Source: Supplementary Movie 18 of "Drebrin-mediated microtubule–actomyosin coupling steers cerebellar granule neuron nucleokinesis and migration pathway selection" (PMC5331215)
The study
The authors film cerebellar granule neurons, purified from postnatal day 7 mice, to test how drebrin, a protein that links microtubules and actin filaments, and Siah2, an E3 ubiquitin ligase, affect the movement of migrating neurons.

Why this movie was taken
It is one of a set of three conditions in dissociated culture: LacZ control, Siah2 alone, and Siah2 together with drebrin NxN. This movie is the third. Drebrin NxN is drebrin with its two Siah recognition motifs (degrons) mutated. Centrin2-Venus (green) marks the centrosome, as a bright spot, and also the cytoplasm; H2B-mCherry (red) marks the nucleus. Drebrin and Siah2 themselves are not shown. Single panel, spinning disk confocal; the methods give z-stacks of 13 sections over 10 µm, but do not say how this movie was projected. 46 frames; the printed clock (h:min:s) runs from 00:00:00 to 01:29:58, about 2 min per frame. Scale bar 10 µm.

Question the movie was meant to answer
How do the nucleus and centrosome move over time in neurons expressing both Siah2 and drebrin NxN, and how directed is that movement?

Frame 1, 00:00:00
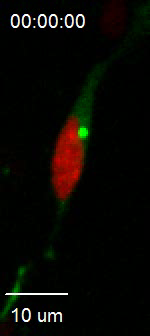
This granule neuron is already polarized for migration, with most of its cytoplasm and its centrosome toward one end of the nucleus. Centrin2-Venus fills a tapering process about 8 µm long ahead of the nucleus, probably the leading process, which narrows and continues toward a neighbouring cell; only a thin, beaded process trails behind. The H2B-labelled nucleus is a spindle about 13 by 5 µm, drawn out along the same axis, and the centrosome lies against its flank, a few micrometres behind its front tip, so it has not yet advanced into the process.

In migrating granule neurons, the centrosome typically moves into the leading process first, with actomyosin and microtubule motors active there, and the nucleus follows in a step. Drebrin, by linking microtubule tips to actin, is thought to help couple these two systems. Siah2, a ubiquitin ligase, recognizes degrons in its targets and opposes migration and maturation. Drebrin NxN lacks those degrons and should escape Siah2, so the experiment asks whether it restores directed movement while Siah2 is in excess. Neither protein is visible, and one still frame cannot tell whether this neuron is resting, between steps or about to move.

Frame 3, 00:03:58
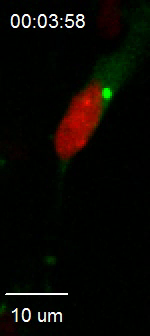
The neuron is in a fast, directed step: nucleus and centrosome travel together toward the leading process. In four minutes the H2B-labelled nucleus advances about 6.5 µm and the centrosome about 7.5 µm, in two roughly similar increments. The neighbouring nucleus barely moves, and a bead in the trailing process stays near its place while the rear of the nucleus pulls away from it, so the soma is truly translocating.

The centrosome stays beside the nuclear flank but gains a little on the nucleus, from about 2 µm behind the tip to almost level with it. This stretch is mainly coupled movement with a slight centrosome gain; the centrosome has not moved ahead into the process. The nucleus also turns to align with the leading process, whose base has widened with cytoplasm, probably making room for it. Microtubule motors linking nucleus to centrosome, actomyosin pulling in front and rear contraction could all contribute; the frames cannot separate them. A brisk step is compatible with drebrin NxN resisting Siah2, but one cell over four minutes cannot establish rescue.

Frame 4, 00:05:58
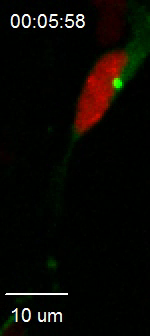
The nucleus now accelerates and slides past the centrosome, so the two are no longer moving in step. In two minutes the H2B-labelled nucleus advances about 6 µm, nearly twice its earlier rate, while the centrosome gains only about 2.5 µm and drops from almost level with the nuclear tip to about 4.5 µm behind it. The neighbouring nucleus and the trailing bead shift by only about 1 µm or less, backward, so this is not field drift.

The nucleus fills the dilation at the base of the leading process, leaving the Centrin2-Venus cytoplasm as a strip along its flank and ahead. Behind it, cytoplasm thins into a drawn-out trailing process.

Motors pulling the nucleus toward the centrosome cannot alone carry it beyond. Other forces probably contribute, such as actomyosin pulling in front or squeezing behind, or motors moving the nucleus along microtubules extending forward. Nuclei overtaking centrosomes has been reported in other granule neurons, so this need not mean a coupling defect.

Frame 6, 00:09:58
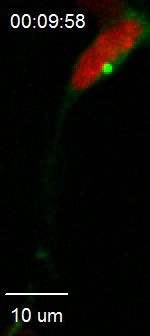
The step continues but slows, and the nucleus keeps sliding past its centrosome. The H2B-labelled nucleus gains about 3.5 µm in the first two minutes and 2.7 µm in the next. Some of the last gain is not translocation, because the trailing bead also shifts about 1.5 µm the same way, from field drift or pull on the process. The distance between nuclear rear and bead, which cancels drift, grows by about 4 µm and then only 1–2 µm.

The soma is now coming up alongside the dim neighbour, their nuclei abutting in projection, so an obstacle or cell contact could help slow it. The centrosome falls from about 5 to 8–9 µm behind the nuclear tip, passing from the front to the rear half. Its late movement is mostly sideways as the nucleus turns to follow the leading process, so it makes little forward progress itself.

The nucleus keeps its length, so it is moving rather than stretching. Probably the centrosome is held by its microtubules or the cortex while actomyosin, or motors on forward-extending microtubules, drive the nucleus; neither is visible. Direction persists, though nucleus and centrosome clearly move apart.

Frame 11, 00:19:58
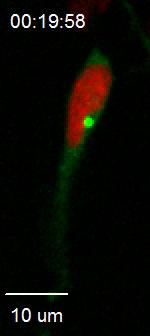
The neuron has reversed: after the nucleus stalls against the dim neighbours ahead, the soma moves back toward the former trailing process. For about six minutes the H2B-labelled nucleus lies alongside theirs in projection; it mainly pivots, shortens from about 14 to 11.6 µm and rounds at its front, while the centrosome drops to 2–3 µm from its rear end. In the last four minutes the nucleus retreats about 7.5 µm and the centrosome 6–7 µm, opening a clear gap from the neighbours, and the nucleus's tapered rear extends further past the centrosome.

Ahead, the broad cytoplasm of the leading process has shrunk to a short cone; behind, Centrin2-Venus now fills a thicker process. The trailing bead also moves back about 7 µm, and the rear-to-bead gap shortens by less than 2 µm, so soma and trailing process moved largely as one. The dim nuclei ahead shift only about 2 µm, in different directions, so uniform drift cannot be the whole cause, but local drift could be part of it.

Probably contact halted the front, or the front lost adhesion and the soma recoiled, or actomyosin and motors repolarized toward the old rear. Either way, the reversal undercuts the persistence of the earlier step, though it does not show that drebrin NxN fails.

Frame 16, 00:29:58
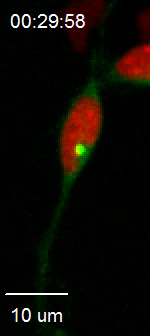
The neuron has largely stopped migrating: it neither continues the reversal nor resumes its first direction. The H2B-labelled nucleus shifts 4–5 µm toward the old rear and the centrosome about 4 µm, but the neighbouring nucleus ahead and the trailing bead shift by similar amounts, so most of this is field drift. The rear-to-bead gap changes little overall. That makes drift a likelier contributor to the earlier retreat too, so its size is uncertain.

Internally the cell stays active. The centrosome wavers between about 3 and 5 µm from the nuclear rear, beside a narrowing of the nucleus, without a sustained lead in either direction. Centrin2-Venus cytoplasm in the rear process thins to a straighter strand, while the front cone broadens, then narrows to a point connected to nearby processes. Probably adhesions at both ends hold the soma under balanced tension. A second neuron's nucleus advances nearly 4 µm sideways toward this front in the last two minutes, so contact might also contribute. A pause alone does not argue against drebrin NxN rescue.

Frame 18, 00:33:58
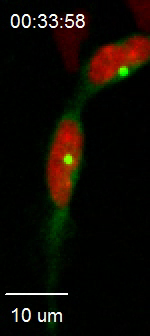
The neuron now renews its reversal, and its nucleus again slides past its centrosome, this time toward the old rear. The nuclear rear advances about 5 µm and the centrosome about 2 µm, so the centrosome goes from roughly 4 to 8 µm from the nuclear rear and ends near mid-nucleus. Drift cannot explain that separation. It does cloud net travel: the dim neighbour ahead shifts about 3 µm the same way, yet the rear-to-bead gap shortens by about 6 µm.

The nucleus lengthens slightly, and in the last two minutes Centrin2-Venus cytoplasm fills and broadens the base of the rear process, much as the front dilated before the first step. The old trailing process is probably becoming the leading one, with actomyosin or motors driving the nucleus ahead of a more firmly held centrosome.

The second neuron, its nucleus now constricted midway, keeps approaching, and a cytoplasmic strand appears to join the two cells. Its nucleus stays about 7 µm behind, so it may be following or pushing. Movement remains active, but not unidirectional.

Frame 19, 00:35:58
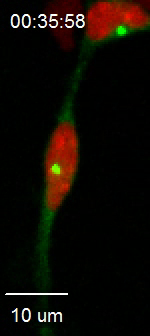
The neuron pauses again while its neighbour, until now approaching, pulls sharply away. The second neuron's nucleus and centrosome retreat together by about 6–7 µm, roughly doubling the gap between the two nuclei from 6–7 to about 13 µm. The dim neighbour shifts about 3 µm the same way, so local drift could explain part of this, but not all. The joining Centrin2-Venus strand stretches thinner and straighter without breaking, so the contact probably bears tension. The withdrawal weakens my idea that the second neuron was following or pushing.

The first soma is not dragged along: its rear-to-bead gap hardly changes, suggesting firm anchorage along the old rear process. Its H2B-labelled nucleus only tilts, while the centrosome crosses the nuclear width and recovers slightly, from about 8 to 6.5 µm behind the old-rear tip. Microtubule pulling or nuclear rotation could do this. The dilation at the base of the rear process narrows to a strand, so the nucleus did not follow that cytoplasm forward as it did in the first step.

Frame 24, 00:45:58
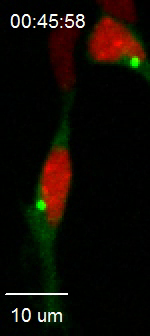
The neuron repositions its centrosome toward the old rear, now the likely front. Between about 00:37 and 00:44 the gap from centrosome to old-rear nuclear tip closes from over 6 µm to about 1.6 µm, then widens to 3.4 µm as the nucleus edges forward again. The nucleus briefly recoils about 2 µm while the centrosome holds, then the centrosome advances more than the nuclear tip. It never passes the tip.

Meanwhile Centrin2-Venus cytoplasm broadens the process base, with a side protrusion beside the centrosome. Probably microtubules captured by cortical motors or actomyosin there pull the centrosome in, resembling preparation for a centrosome-led step. Net travel is uncertain: the nucleus gains only about 3 µm, the dim neighbour moves further the same way, and the bead is no longer distinguishable.

The joining strand fades until no link to the second neuron is visible, so contact has probably been lost, though it could lie out of focus. That neuron's centrosome shifts toward its opposite process, suggesting repolarization away.

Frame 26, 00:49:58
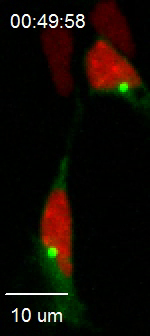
The neuron now takes a second real step, toward the old rear, which is now acting as its leading side. Over four minutes the front tip of the H2B-labelled nucleus advances about 8.5 µm, in two equal increments, and the centrosome about 7.5–8 µm. The dim neighbour shifts only about 1 µm. The second neuron moves 4 µm the same way, so some drift is possible, but it cannot account for the whole step.

The centrosome stays 3–4 µm behind the nuclear tip, so this is coupled transport, not the centrosome-led step I anticipated. The nucleus lengthens by 1–2 µm because its front gains more than its rear, and that front narrows into a tongue about 2 µm wide that passes beside the centrosome. This suggests traction ahead, perhaps actomyosin or motors in the broadened Centrin2-Venus cytoplasm at the process base, or squeezing of the nucleus past that crowded base.

Behind, the cone draws out into a thin strand that is again visible toward the second neuron, so contact may not have been lost. That neuron's centrosome slips back along its nucleus, weakening the idea that it had repolarized away.

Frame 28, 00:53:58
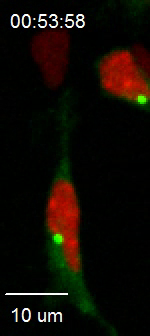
The second step has ended in a pause, and the nucleus and centrosome come apart again, this time because the centrosome moves rearward. In the first two minutes the H2B-labelled nucleus and the centrosome both slip back about 1 µm, matching the dim neighbour, so this could be drift. Then the centrosome drops back about another 1 µm while the nuclear tip edges forward slightly, leaving it about 5–6 µm behind that tip. The nucleus lengthens by about 1 µm as its narrow front tongue extends to about 4.5 µm, so the nuclear front is probably still being drawn or squeezed into the process.

Ahead, the spread Centrin2-Venus cytoplasm and its side protrusion consolidate into a tapering process with a thin extension, probably an oriented leading process. The cone behind also thickens. Tension from both ends, or microtubules pulling rearward on the centrosome, could explain the separation.

The second neuron moves away with its centrosome advancing more than its nucleus, which revives the idea that it had repolarized. The rear strand forks at about 00:52, one branch still reaching that neuron; two minutes later it ends diffusely beside the dim neighbour. The two cells had therefore probably stayed in contact until now and have let go as the second one leaves.

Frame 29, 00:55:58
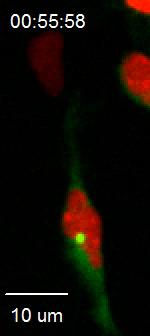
The neuron is still paused along its migration axis, but it reshapes and swings sideways, aligning with its new leading process. The H2B-labelled nucleus shortens from about 15 to 13 µm and widens by about 1 µm. Its rear moves up by roughly 1.5 µm while its front tip slips back by about 0.6 µm, so this is compaction rather than a step. Rear actomyosin contraction or release of stretch could cause it.

Nucleus and centrosome shift sideways together by about 3 µm. The second neuron moves similarly but the dim neighbour does not, so drift is possible. The leading process straightens, however, and its far visible part stays in line, as if held under tension. Centrin2-Venus cytoplasm also thickens it further from the soma, probably extending the dilation forward.

The centrosome stays at the nuclear notch, roughly 5 µm behind the tip, so the earlier separation has stopped growing. The neuron keeps its new polarity, but the centrosome does not lead.

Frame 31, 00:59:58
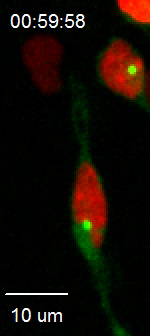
The neuron reverses again, moving back toward its original leading side, the dim neighbour. Over four minutes the trailing end of the H2B-labelled nucleus moves about 4.3 µm that way, the opposite tip about 3.4 µm and the centrosome only about 2 µm, at fairly steady rates. The dim neighbour barely shifts along this axis, so drift explains little. My earlier statement that the cell was keeping its new polarity held only briefly.

The nucleus draws further away from the centrosome, which ends about 10 µm behind the newly advancing end. The nuclear body slims slightly, while the narrow tongue, now at its rear, remains as a finger about 3 µm long, set off by a sharp step where the centrosome and dense Centrin2-Venus cytoplasm lie. As in earlier moves, the nucleus probably responds to actomyosin or motors while the centrosome stays more firmly held.

The process the soma is leaving thins to a strand, while its distal swelling stays put, suggesting adhesion there and stretch between. On the advancing side, Centrin2-Venus cytoplasm widens and reaches further beside the dim neighbour, so repolarization or elastic recoil could both contribute. Movement is active, but its direction is not persistent.

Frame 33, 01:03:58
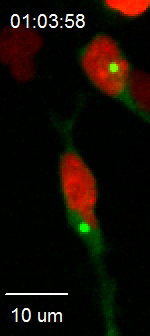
The neuron continues its retreat toward the original leading side only in its nucleus, while its centrosome takes up a place at the base of the opposite process. In the first two minutes the H2B-labelled nucleus compacts, both tips moving inward by about 0.6 µm, as the centrosome moves nearly 1 µm toward that process. The nucleus then shifts 2–3 µm the other way while the centrosome barely follows. The gap from centrosome to trailing nuclear tip falls from about 3.5 µm to under 1 µm. Both neighbours drift sideways by 3–4 µm, but that cannot create this separation.

The finger at the nucleus's trailing end shortens and tapers as the centrosome draws level with its tip, so the nucleus is being withdrawn from beside the centrosome, which now sits in Centrin2-Venus cytoplasm. Microtubules anchored in that process probably hold or pull the centrosome while actomyosin moves the nucleus.

On the advancing side, the broad process shortens and forks, one branch pointing toward the second neuron. It may be exploring or retracting, so my suggestion of repolarization that way is weakened. The centrosome's position could equally favour another reversal.

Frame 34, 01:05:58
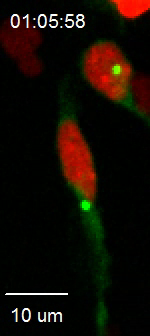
The neuron speeds up its return toward the original leading side, and the centrosome is now carried along behind the nucleus. In two minutes the front of the H2B-labelled nucleus advances about 5 µm, its trailing end about 4.3 µm and the centrosome about 3.6 µm, nearly matching the fastest earlier step. The dim neighbour moves less than 1 µm this way and the second neuron about 1 µm against it, so drift explains little.

The nucleus lengthens slightly, and the centrosome ends just beyond its trailing tip. Resistance from this tether, or traction ahead, could draw the nucleus out. The front process loses its fork and becomes one broad Centrin2-Venus cone about 7 µm long, which revives repolarization over simple retraction. The centrosome's position did not bring the reversal I considered possible.

Behind, the cytoplasm thins, and a distal swelling, if it is the same one, moves roughly 3 µm with the soma. The rear process is probably being dragged or contracting, so its anchorage looks weaker than I proposed.

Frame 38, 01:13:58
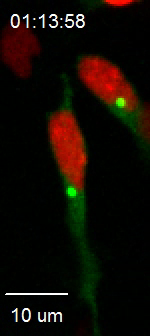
The neuron's return toward the original leading side ends in a stall close to the second neuron, and its cytoplasm regroups on the opposite side. In the first two minutes the centrosome advances over 4 µm, the trailing nuclear end 3–3.5 µm and the front only about 2 µm, so the centrosome catches up and the H2B-labelled nucleus compacts by at least 1 µm. This suggests pull or contraction from behind, perhaps by rear actomyosin. The soma then slips back, the nucleus by about 1 µm and the centrosome about 2 µm; the dim neighbour moves slightly the other way, so uniform drift is unlikely.

The front Centrin2-Venus cone collapses to a thread with a frilled tip, which lies against the second neuron's rear in projection at 01:08–01:10 and then withdraws, recovering only as a narrow process. Contact could therefore have halted the advance, and my revived idea of repolarization that way is weakened. Cytoplasm instead broadens beside the centrosome at the opposite base, as if that process were regaining dominance, though no step follows yet.

The second neuron's centrosome moves about 5 µm toward its far process, more than its slimming nucleus does, which is compatible with repolarization away.

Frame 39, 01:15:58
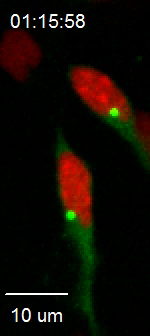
The neuron reverses again and takes one of its fastest steps, into the process where its cytoplasm and centrosome had just gathered. In two minutes both ends of the H2B-labelled nucleus move about 6 µm toward the old rear, while the centrosome moves only about 3.7 µm. Neighbouring nuclei shift 0.6–1.7 µm the same way, so drift explains a minority of this.

The centrosome was at the nuclear tip before the step, as in a centrosome-first arrangement, but the nucleus then slides past, leaving it about 2 µm behind. Nuclear length hardly changes, so this is translocation, not stretching. The nucleus enters the dilated process base, and the Centrin2-Venus cytoplasm ahead narrows. Actomyosin, or motors on forward-extending microtubules, probably supply the extra nuclear movement.

The opposite process shortens to a small cone, its visible tip retreating further than the soma moves. Lost adhesion there and elastic recoil could therefore contribute. Motility remains brisk, but its direction keeps switching.

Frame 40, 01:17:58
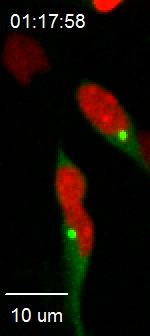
The neuron keeps moving toward the old rear, but its nucleus now stretches and pinches instead of travelling as a rigid body. The front of the H2B-labelled nucleus advances about 4.6 µm in two minutes and its trailing end only about 2.4 µm, so it lengthens by about 2 µm and a waist forms near its middle. The centrosome moves about 3 µm, dropping from 2 to 3.6 µm behind the nuclear tip.

The dim neighbour shifts under 1 µm along this axis, but nuclei on the other side move 2–3 µm the same way, so net travel is uncertain; the stretching and centrosome separation are not drift. Probably force applied ahead draws the nuclear front into the Centrin2-Venus-filled process base while the rear resists, or an actomyosin ring squeezes the middle. The waist lies a few micrometres behind the centrosome, so the centrosome itself is unlikely to be denting it.

The second neuron's centrosome moves more than its nucleus and reaches the tip facing its process, further supporting repolarization away.

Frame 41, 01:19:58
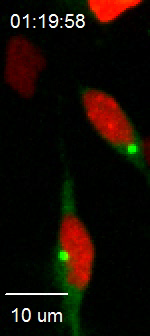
The neuron completes its step toward the old rear as the lagging end of its nucleus catches up. In two minutes the trailing end of the H2B-labelled nucleus advances about 8 µm and its front about 5.4 µm, so the nucleus shortens by roughly 2.5 µm and the waist disappears. Neighbouring nuclei shift about 1.3–1.6 µm the same way, a minority of this movement.

Stretch followed by recoil suggests that resistance at the rear gave way, through adhesion release, passage of the rear half through a constriction, or actomyosin squeezing from behind. Elastic return of the nucleus could add to the rear's speed, but the front's advance also needs continuing force. Centrin2-Venus cytoplasm now fills a longer tapering trailing process, with a faint thread beyond it, where the nuclear rear withdrew.

The centrosome advances only about 3.5 µm, falling to about 5.5 µm behind the tip, near mid-nucleus. The nucleus has again overtaken it, so the step is sustained but not centrosome-led.

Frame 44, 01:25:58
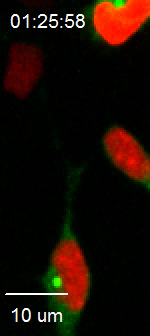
The neuron's step toward the old rear runs down, and its centrosome then catches up. In the first two minutes the H2B-labelled nucleus advances about 2.5 µm, but the dim neighbour shifts about 1.2 µm the same way, so perhaps half is drift. After that the nucleus gains only 0.3–0.7 µm per frame. The centrosome lags to about 6.4 µm behind the nuclear tip, then moves about 2.2 µm in the last two minutes, closing the gap to about 5 µm.

Centrin2-Venus cytoplasm bulges beside the centrosome with a small side protrusion, where microtubules captured at the cortex probably pull it forward. This resembles the repositioning before the second step, but no new step follows yet. Behind, the trailing cone draws out into a thread and ends with a small fork, so that side remains active.

The second neuron moves away steadily, its nucleus covering about 7 µm behind a centrosome that leads until it leaves the field. This supports its repolarization away and shows that a centrosome-first arrangement occurs in this culture.

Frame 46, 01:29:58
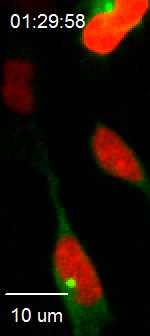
The neuron ends the movie paused, preparing its cytoplasm toward the old rear without taking another step. In the first two minutes the front of the H2B-labelled nucleus slips back about 1.7 µm and its rear about 1 µm; the front then regains about 0.7 µm. The dim neighbour moves about 2.5 µm the opposite way over the interval, so uniform drift is unlikely to cause the slip.

The nucleus pivots, and the centrosome swings sideways with it by about 2 µm. The centrosome closes to roughly 4 µm behind the tip, but mainly because the nucleus retreats. The side protrusion disappears as Centrin2-Venus cytoplasm fans out ahead of the nucleus, probably with renewed adhesion and actin-driven spreading. Behind, the fork gives way to a straighter strand, compatible with tension.

The second neuron's retreat has stopped, so its movement away may be no more persistent than this cell's. Overall, this Siah2 and drebrin NxN cell stays motile and bipolar, but reverses repeatedly, and its nucleus often overtakes its centrosome. One neuron cannot decide rescue.

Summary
This granule neuron migrates in short bursts separated by pauses, and either of its two processes can serve as the leading one. Its nucleus and centrosome are only loosely coupled. From 00:00 to about 00:10 the soma stepped toward its original leading process; the centrosome first kept pace and drew almost level with the nuclear tip, then the nucleus slid past. It stalled against dim neighbouring nuclei and retreated (00:10–00:20), though drift clouds that distance, then paused until about 00:30. Movement toward the old rear resumed around 00:32 and, after centrosome repositioning (00:37–00:44), became a coupled step at 00:46–00:50, in which the nuclear front was drawn into a narrow tongue beside the centrosome. The neuron returned toward its original front at 00:56–01:08 with its centrosome trailing, stalled beside a second neuron, then made a sustained step toward the old rear (01:14–01:20), with its nucleus stretching, pinching and shortening, and ended paused. Centrin2-Venus cytoplasm repeatedly shifted between the two process bases. Probably actomyosin and motors on microtubules move the nucleus while microtubules or cortical attachments hold the centrosome; none of these was labelled.

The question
Partly answered. Both move actively, the nucleus at up to about 3.6 µm/min and the centrosome at up to about 2.4 µm/min, sometimes together (00:00–00:04, 00:46–00:50). Often the nucleus overtakes (00:04–00:10, 00:32–00:34, 01:14–01:20) or moves off and leaves the centrosome behind it (00:56–01:06). The centrosome never clearly led a whole step; it came nearest at 00:03:58, almost level with the nuclear tip, and at 01:13:58, at the tip. Directedness is low: the nucleus travelled about 103 µm but ended only about 18 µm from its start (net-to-path ratio near 0.2), and only about 7 µm farther from the dim neighbour, so even net travel is uncertain. In the companion movies, the LacZ cell covered about 41 µm net over 66 µm (0.6; roughly 8 µm was shared by a dim nucleus nearby), with its centrosome on the front side of the nucleus. The Siah2-alone cell stayed compact with short protrusions and an indented nucleus, and covered about 16 µm net over 55 µm (0.3). The NxN cell thus has the bipolar shape and brisk steps that the Siah2-alone cell lacks, but not the sustained direction of the LacZ cell. Drift affects these ratios, and one cell per condition cannot show whether drebrin NxN rescues migration. Backward steps alone are not abnormal: nuclei of control granule cells also make them often (PMC11310688).

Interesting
First, the nucleus overtook its centrosome, or moved away from it, in both directions. The nucleus may receive forces independent of centrosomal pulling; in granule cells, both dynein and kinesin-1, recruited by Nesprin-2, are needed for nuclear movement (PMC11310688). I am confident of the separation, not its cause. Image microtubules and F-actin while acutely inhibiting myosin II, dynein or kinesin-1, or ablate the centrosome.

Second, the nucleus deformed as it moved: its front narrowed to a tongue about 2 µm wide at 00:48–00:54, and it lengthened and pinched at 01:16–01:18, then shortened as its rear caught up by 01:20. This suggests traction ahead against rear resistance, or an actomyosin constriction. The shape changes are clear; the mechanism is a guess. Label myosin II and the nuclear lamina, and alter adhesion or lamin levels.

Third, two advances toward the original front ended beside neighbours (about 00:10 and 01:08) before the soma reversed, and cytoplasm broadened at a process base before some steps (01:13:58), but not reliably: a dilation at 00:34 and a cone at 01:06 both subsided. Contact may tip a competition between the two bases. I am moderately sure of the pattern in this cell, and unsure of its cause. Test it with isolated cells, by correlating cytoplasmic volume and contact with the next step across many cells, and by locally activating Rac in one process.

